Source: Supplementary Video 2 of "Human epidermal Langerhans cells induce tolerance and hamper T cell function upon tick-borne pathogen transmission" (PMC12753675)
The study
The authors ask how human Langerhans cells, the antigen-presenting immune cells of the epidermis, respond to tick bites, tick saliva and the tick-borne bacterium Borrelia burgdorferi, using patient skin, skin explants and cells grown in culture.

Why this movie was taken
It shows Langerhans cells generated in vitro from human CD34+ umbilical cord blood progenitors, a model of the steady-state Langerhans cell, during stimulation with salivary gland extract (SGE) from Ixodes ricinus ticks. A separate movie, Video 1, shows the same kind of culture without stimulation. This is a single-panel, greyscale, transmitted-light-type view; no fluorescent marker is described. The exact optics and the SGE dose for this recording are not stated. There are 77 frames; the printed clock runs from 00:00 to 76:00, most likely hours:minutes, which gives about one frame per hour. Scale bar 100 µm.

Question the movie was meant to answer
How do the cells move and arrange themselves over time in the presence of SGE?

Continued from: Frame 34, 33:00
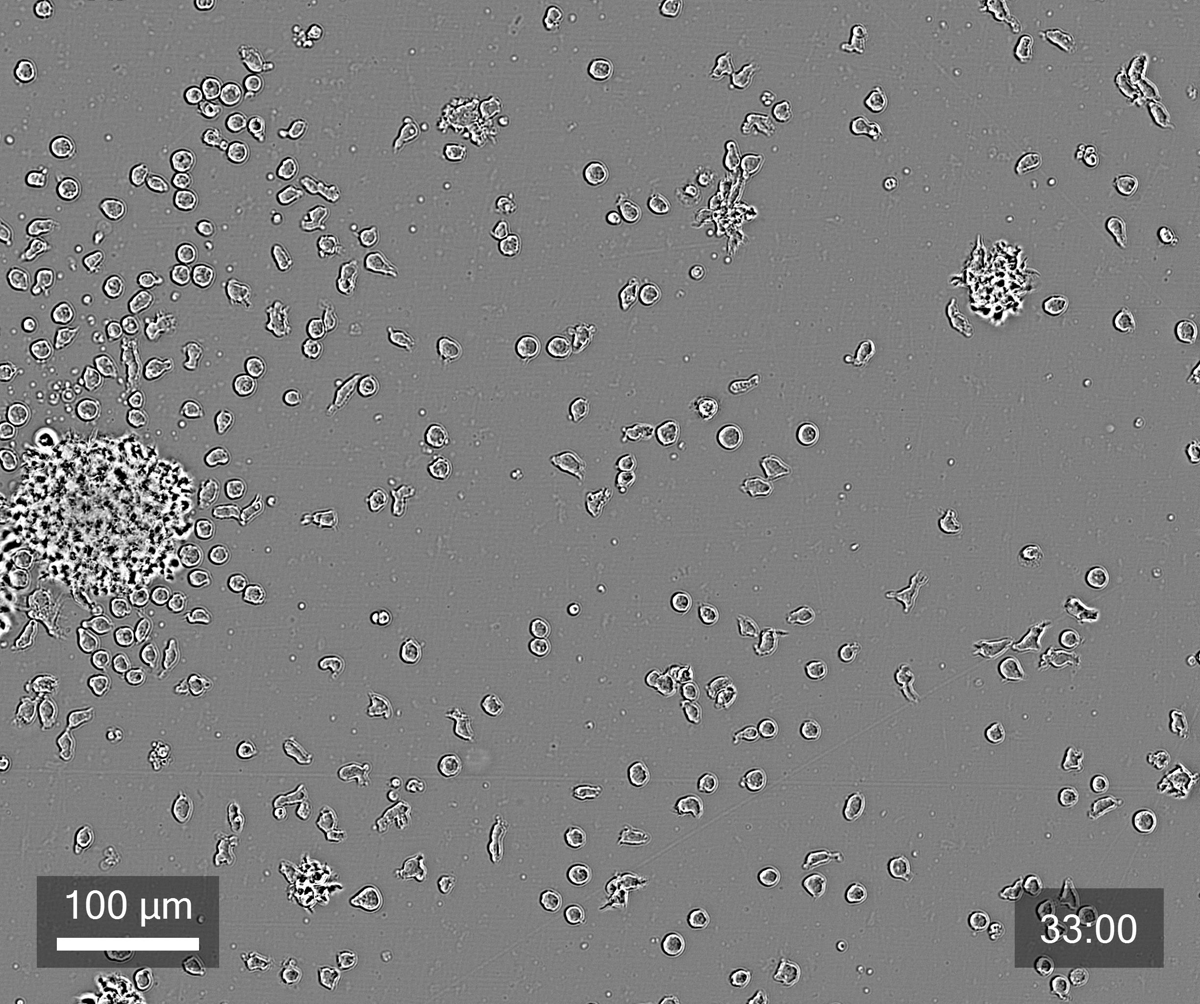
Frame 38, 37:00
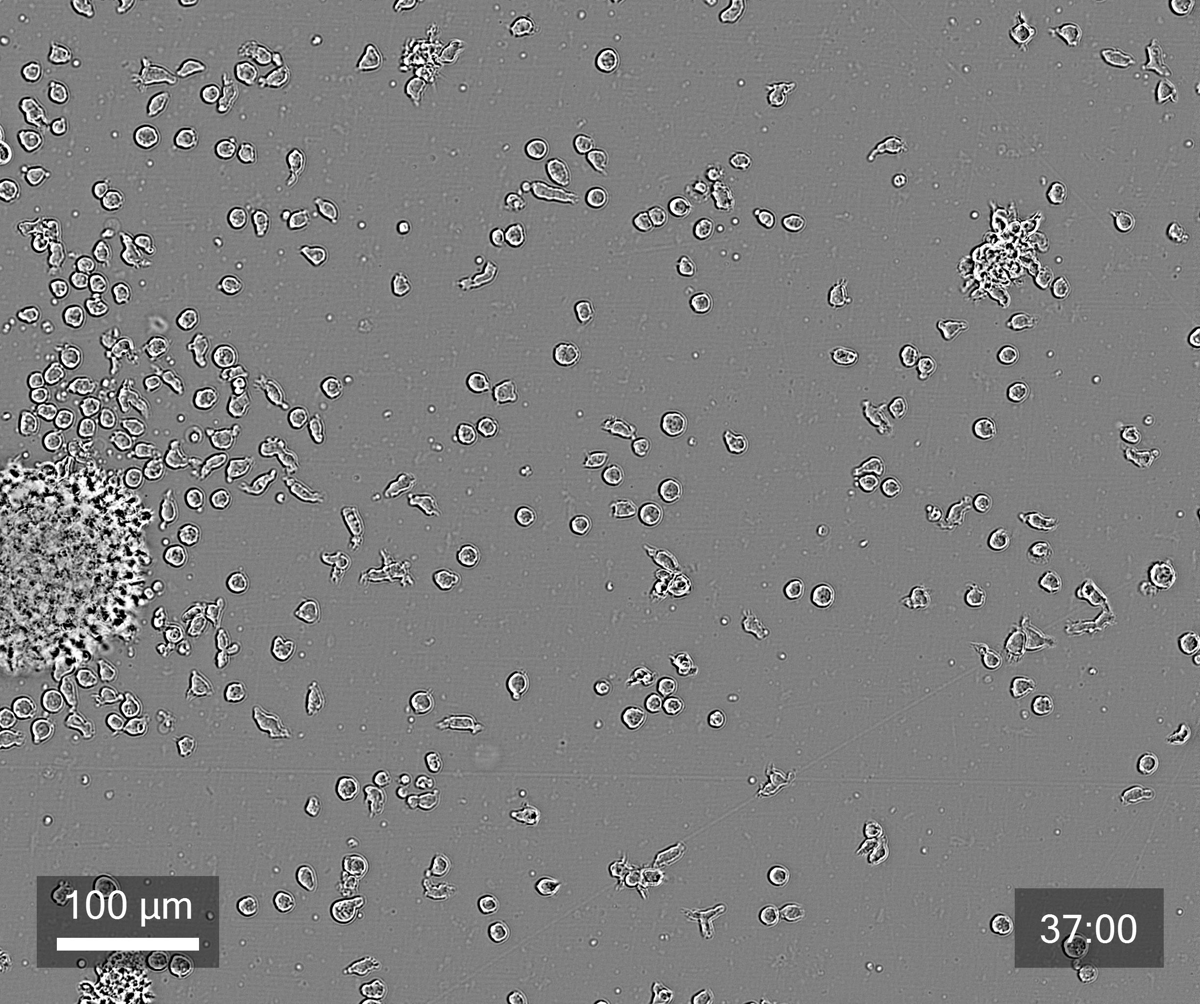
The two large aggregates have probably fused. Their masses join along a lower lobe at 34:00, and by 35:00 they share one continuous body that then rounds up. Its visible height is now nearly 150 µm, against about 115 µm at 33:00, even though part lies out of view. Over the same four hours its free edge draws back about 45 µm toward the hidden partner, as expected when cortical tension and maturing adhesions pull two joined masses into one sphere. Contact can therefore lead to merging, but over hours. The unstimulated culture does the same: two larger aggregates that touch at 15:00 there form one body by 20:00, so fusion does not require the extract. Drift of a larger hidden part into view remains possible here.

Small groups are less stable beside it. One below the aggregate at 34:00 probably crawled around its rim at about 100 µm per hour, touching its upper edge at 36:00. By 37:00 it is gone from that site, with a fan of elongated cells nearby, so it may have come apart or moved off rather than being absorbed whole. Single cells now crowd that upper side most. The far-side group persists but loosens, with cells projecting outward, and most cells elsewhere remain single.

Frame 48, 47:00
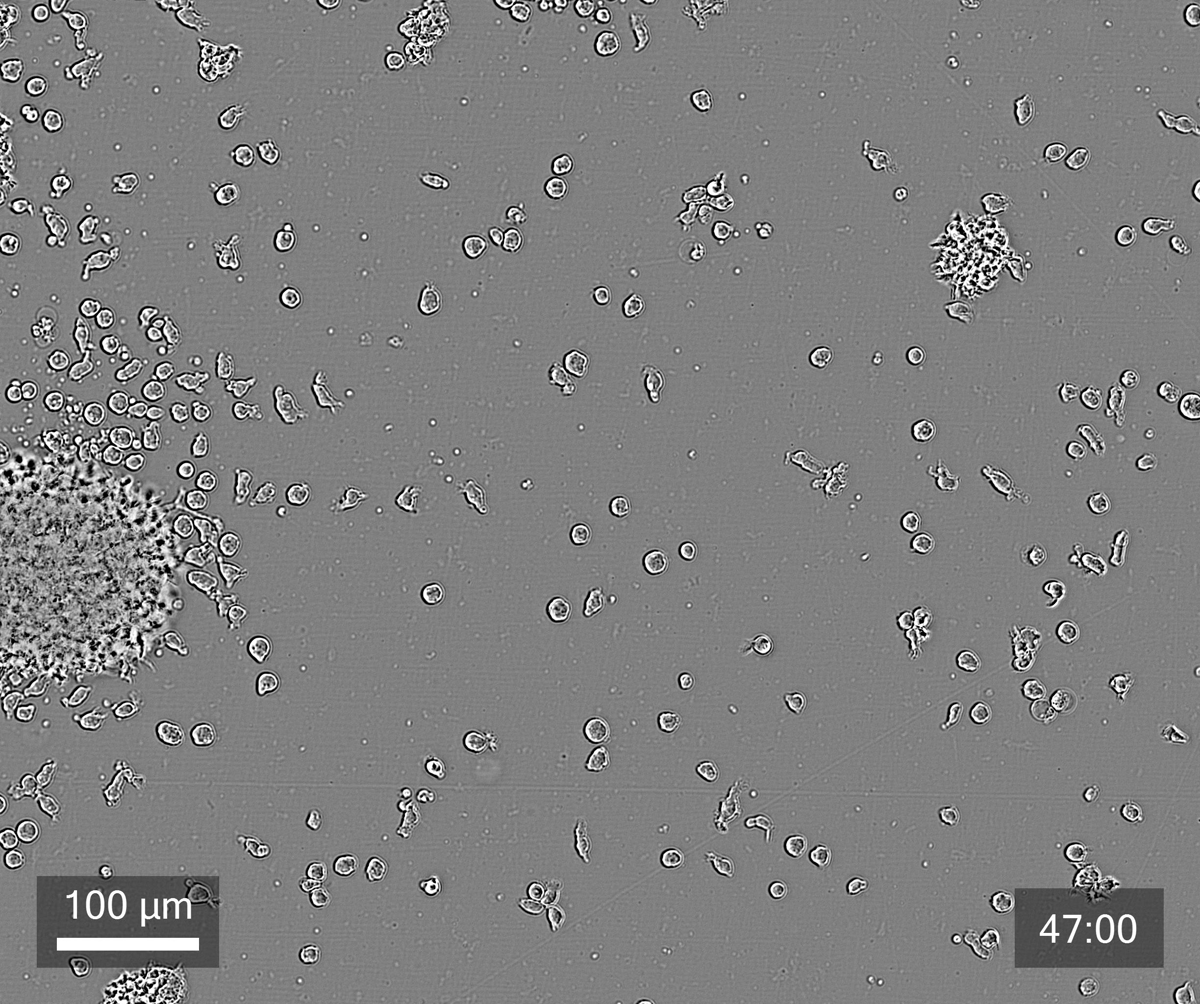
The large aggregate is holding as one body, which supports the fusion reading: ten hours on, it has not split. Its visible height rises from about 148 to 160 µm and its free edge advances roughly 20 µm. This could be added cells or simply more of it drifting into view. Crawling cells still crowd its upper rim and shift toward its outer side by 44:00–45:00. The open field beyond it is thinning, from about 200 cells at 25:00–30:00 to about 150–160 now. Retention in aggregates, departure or death could each contribute. In the unstimulated culture the open plastic instead fills with cells over these hours, many of them spread and branched, but that field also began with far more aggregated cells.

The far-side group did not go on to disperse, as its loosening at 37:00 might have suggested. It alternates between spiky and compact, staying about 60–65 µm wide, so adhesion probably keeps up with the pulling of its outer cells. Smaller groups remain transient: a compact one at 43:00 probably moved about 200 µm toward the large aggregate by 44:00, then about 95 µm away while loosening, and was no longer recognisable by 47:00. A few cells bear thin, swollen membrane balloons, probably isolated deaths.

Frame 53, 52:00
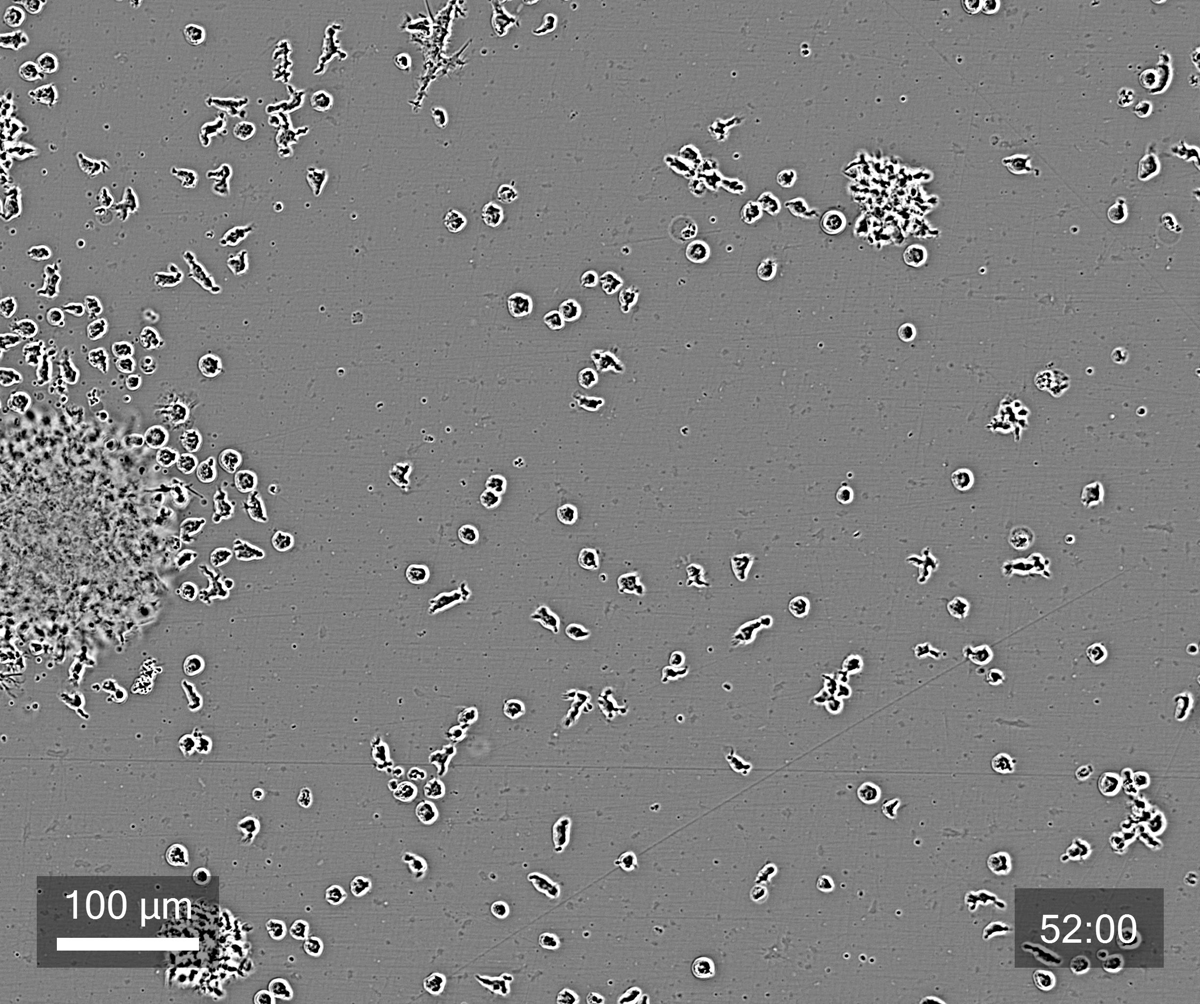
The large aggregate goes on holding as one body, and most change is now in the smaller groups. Its visible height rises gradually from about 160 to 175–180 µm by 51:00, but its free edge makes no lasting advance. Modest recruitment, reshaping or drift of its hidden part could each explain this. Motile cells still crowd the rim, yet none is clearly seen being absorbed.

A compact group near the upper edge opens between 49:00 and 50:00 into a branched, spread form, with a process about 70 µm long that lasts to 52:00. Its cells probably gripped the plastic more strongly and pulled outward; maturation is possible but unproven without markers. The far-side group shifts about 60 µm, turning compact at 50:00 and spiky again, still roughly 65 µm wide.

One ballooned cell has stayed put, supporting isolated death. The darker interiors at 52:00 reflect refocusing. Most cells remain single.

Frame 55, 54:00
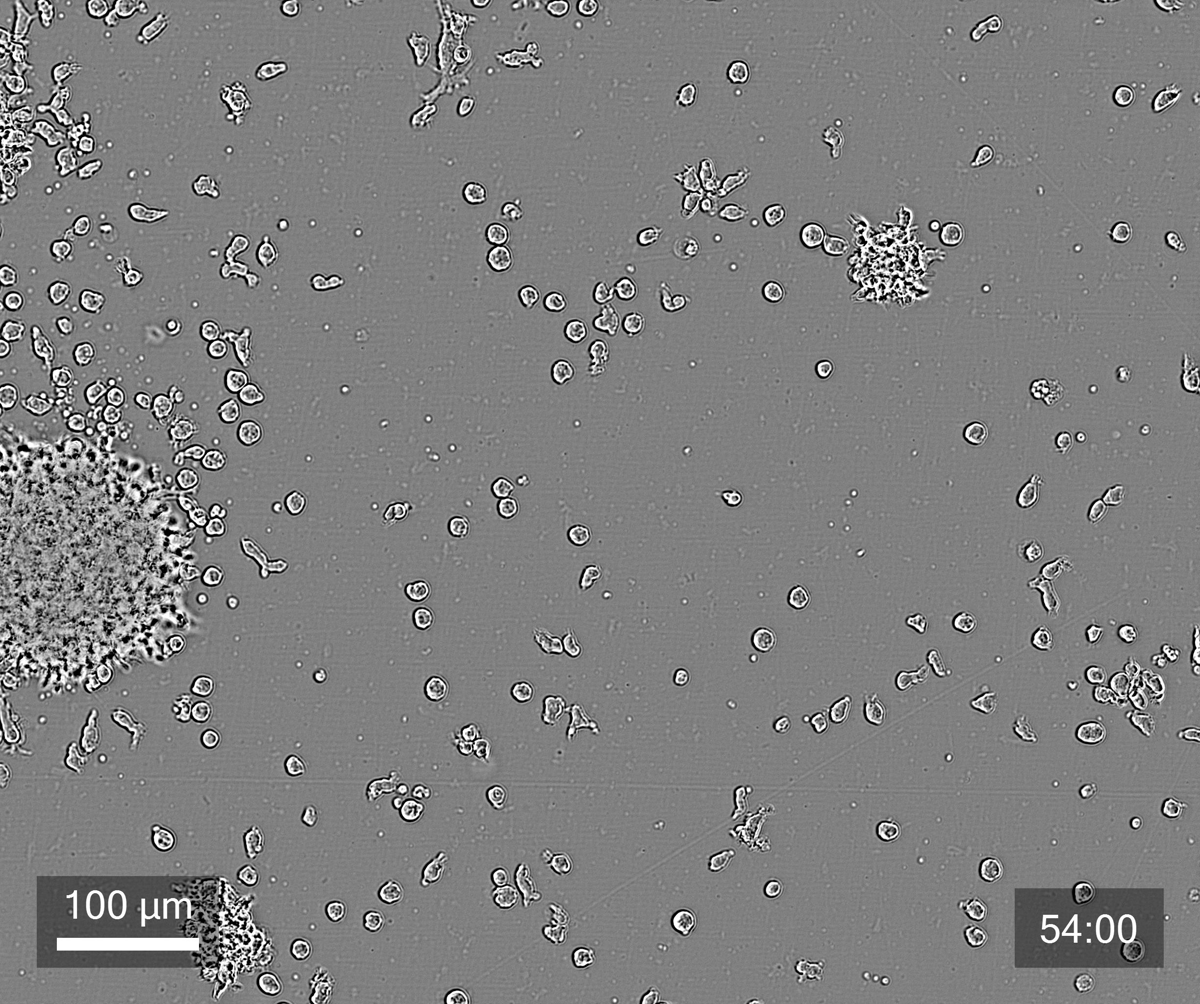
The large aggregate is still one cohesive body, now edging slowly across the plastic without clear growth. Its free edge advances about 10–15 µm and its visible height stays near 180 µm; part of its other shift is the whole field moving, as the stationary dead cells show. Fewer loose cells now flank the outer side. Some may have joined or been overrun by the mass, but others probably crawled off, and no absorption is visible. Sharper rim cells and paler interiors reflect refocusing, not activation.

Small groups show different balances of adhesion and pulling. Near the far-side group, elongated cells go from an irregular chain to a star-like rosette by 53:00, holding at the centre while their outer ends spread. A looser group probably crawled about 100 µm over two hours, rearranging as it went. The far-side group tightens, then turns spiky again at about 65 µm wide. The branched upper group is still spread four hours after it opened, so this shape outlives an hourly fluctuation, although it need not be permanent. Most other cells remain single.

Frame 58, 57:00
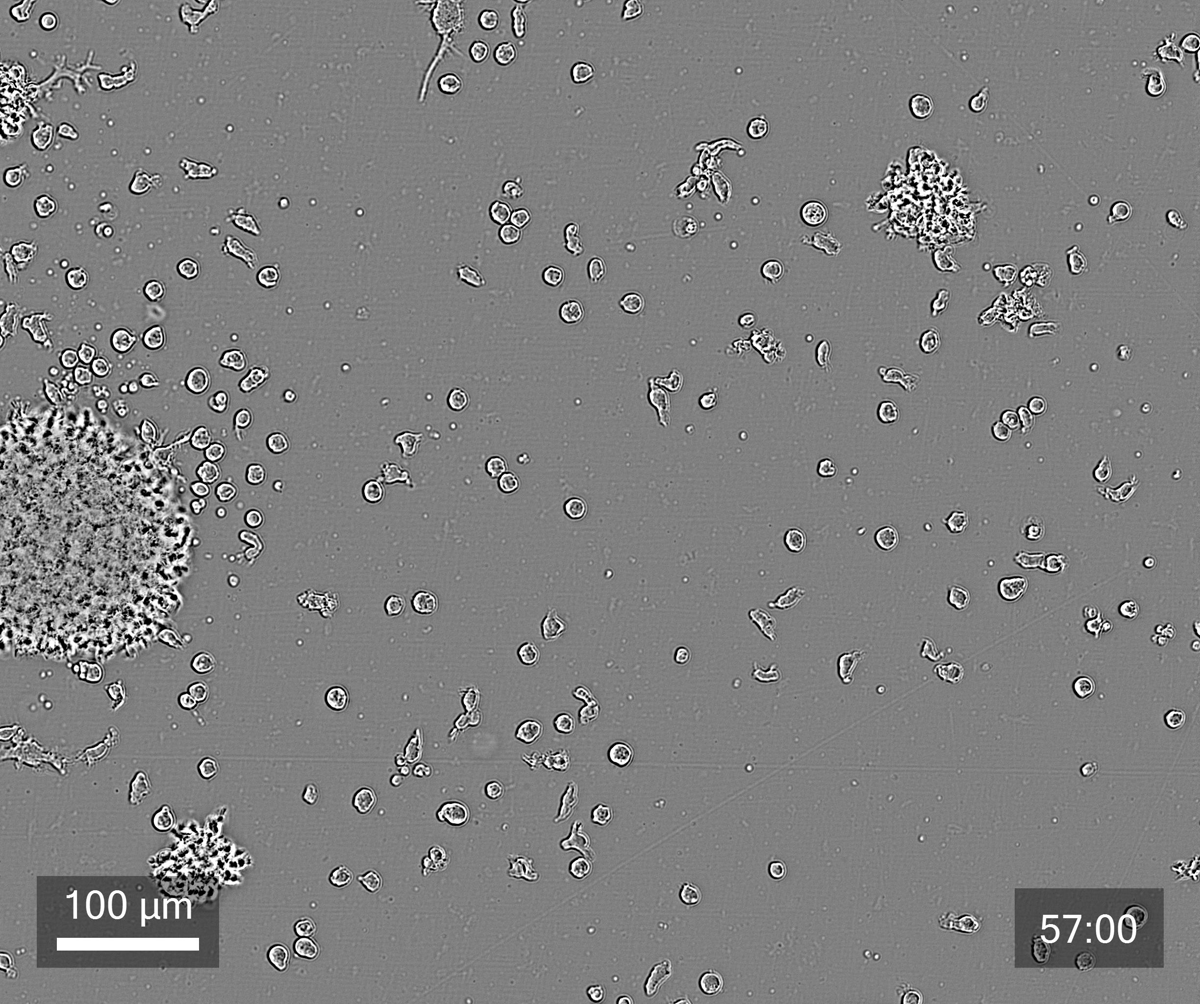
The cohesive groups are staying intact while looser ones form and break up within hours. After allowing for a field shift of about 15 µm, the large aggregate barely moves and keeps its height near 175 µm, so no net recruitment is visible. Round and crawling cells still mill around its upper outer rim without clearly joining.

The far-side group moves about 35 µm, rounds up and now measures roughly 75–80 µm across, against 65 µm before. It may have taken in cells that touched it at 54:00, but flattening could also widen it. A loose cluster settles beside it by 56:00 without merging. In contrast, a small gathering in mid-field at 55:00–56:00 has separated into elongated cells, while the nearby rosette holds its place.

Some cells grip the plastic more: a branched form about 50 µm long has lain against the group near the upper corner since 56:00, either a process of that group or a separate flattened cell, and spread cells lie below the large aggregate. This could be dendrite extension, but maturation remains unproven.

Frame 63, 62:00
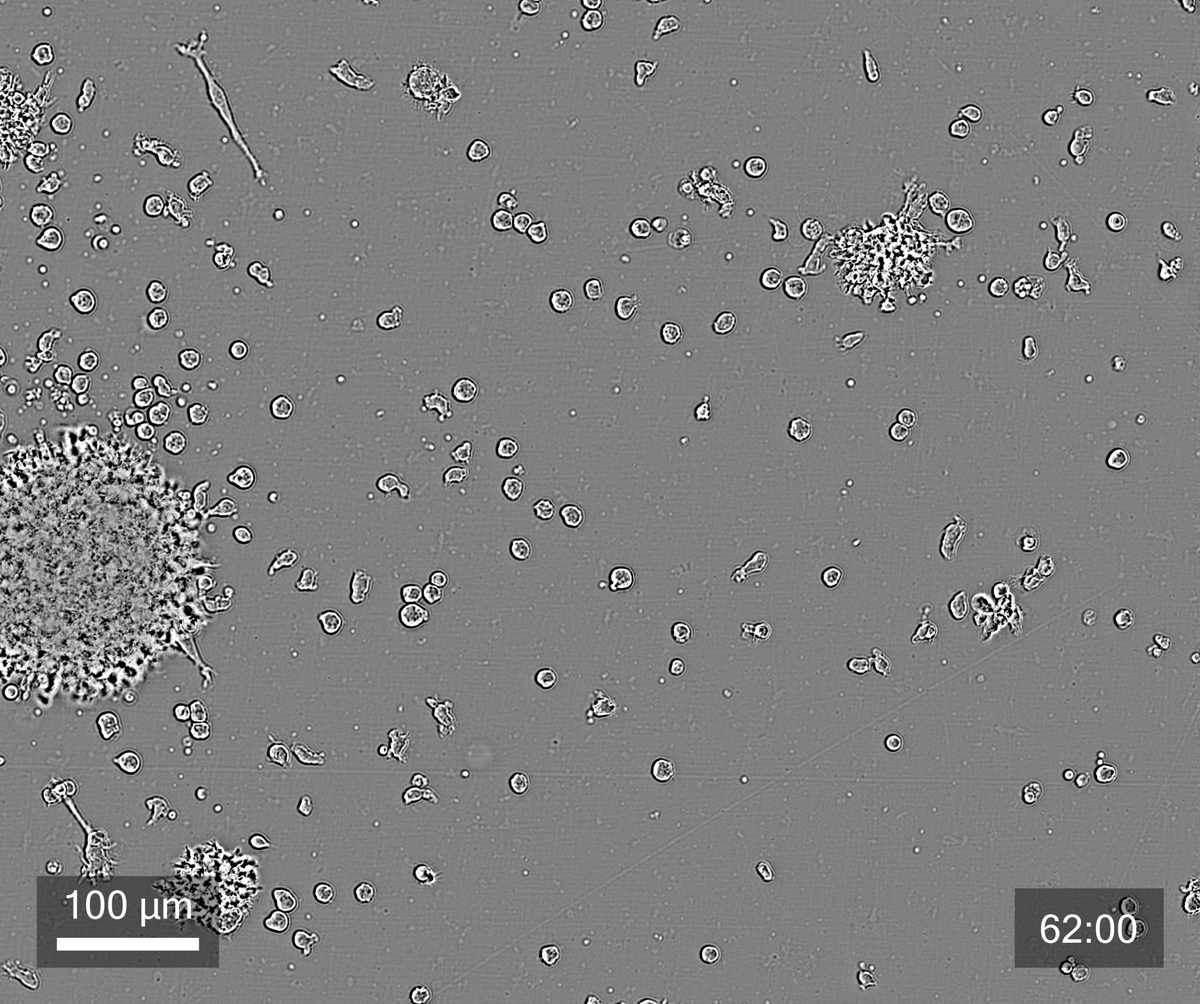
A few cells now adhere strongly to the plastic and stretch over it, while the aggregates stay cohesive. The branched form beside the upper-corner group proves to be a separate spread cell: it stands free by 59:00, crawls away, and by 62:00 is a bipolar cell about 100–110 µm long. Firm, probably integrin-based grip at both ends would hold that shape. It could reflect maturation or another myeloid type in the progenitor culture. Below the large aggregate, a spread chain has likewise pulled into a stalked form. Spread, branched cells are also common in the unstimulated culture, so they are not a signature of the extract.

Spreading can be reversible: the branched upper group probably lost its long process by 61:00 and rounded to about 40 µm.

The large aggregate advances about 10–15 µm after allowing for field shift, with visible height near 190 µm. Rim cells project more, one process reaching about 40 µm, but no absorption is clear. Open areas thin further, from about 170–180 cells at 54:00–56:00 to about 135. The far-side group moves roughly 40 µm intact and turns spiky again, while its loose neighbour disperses.

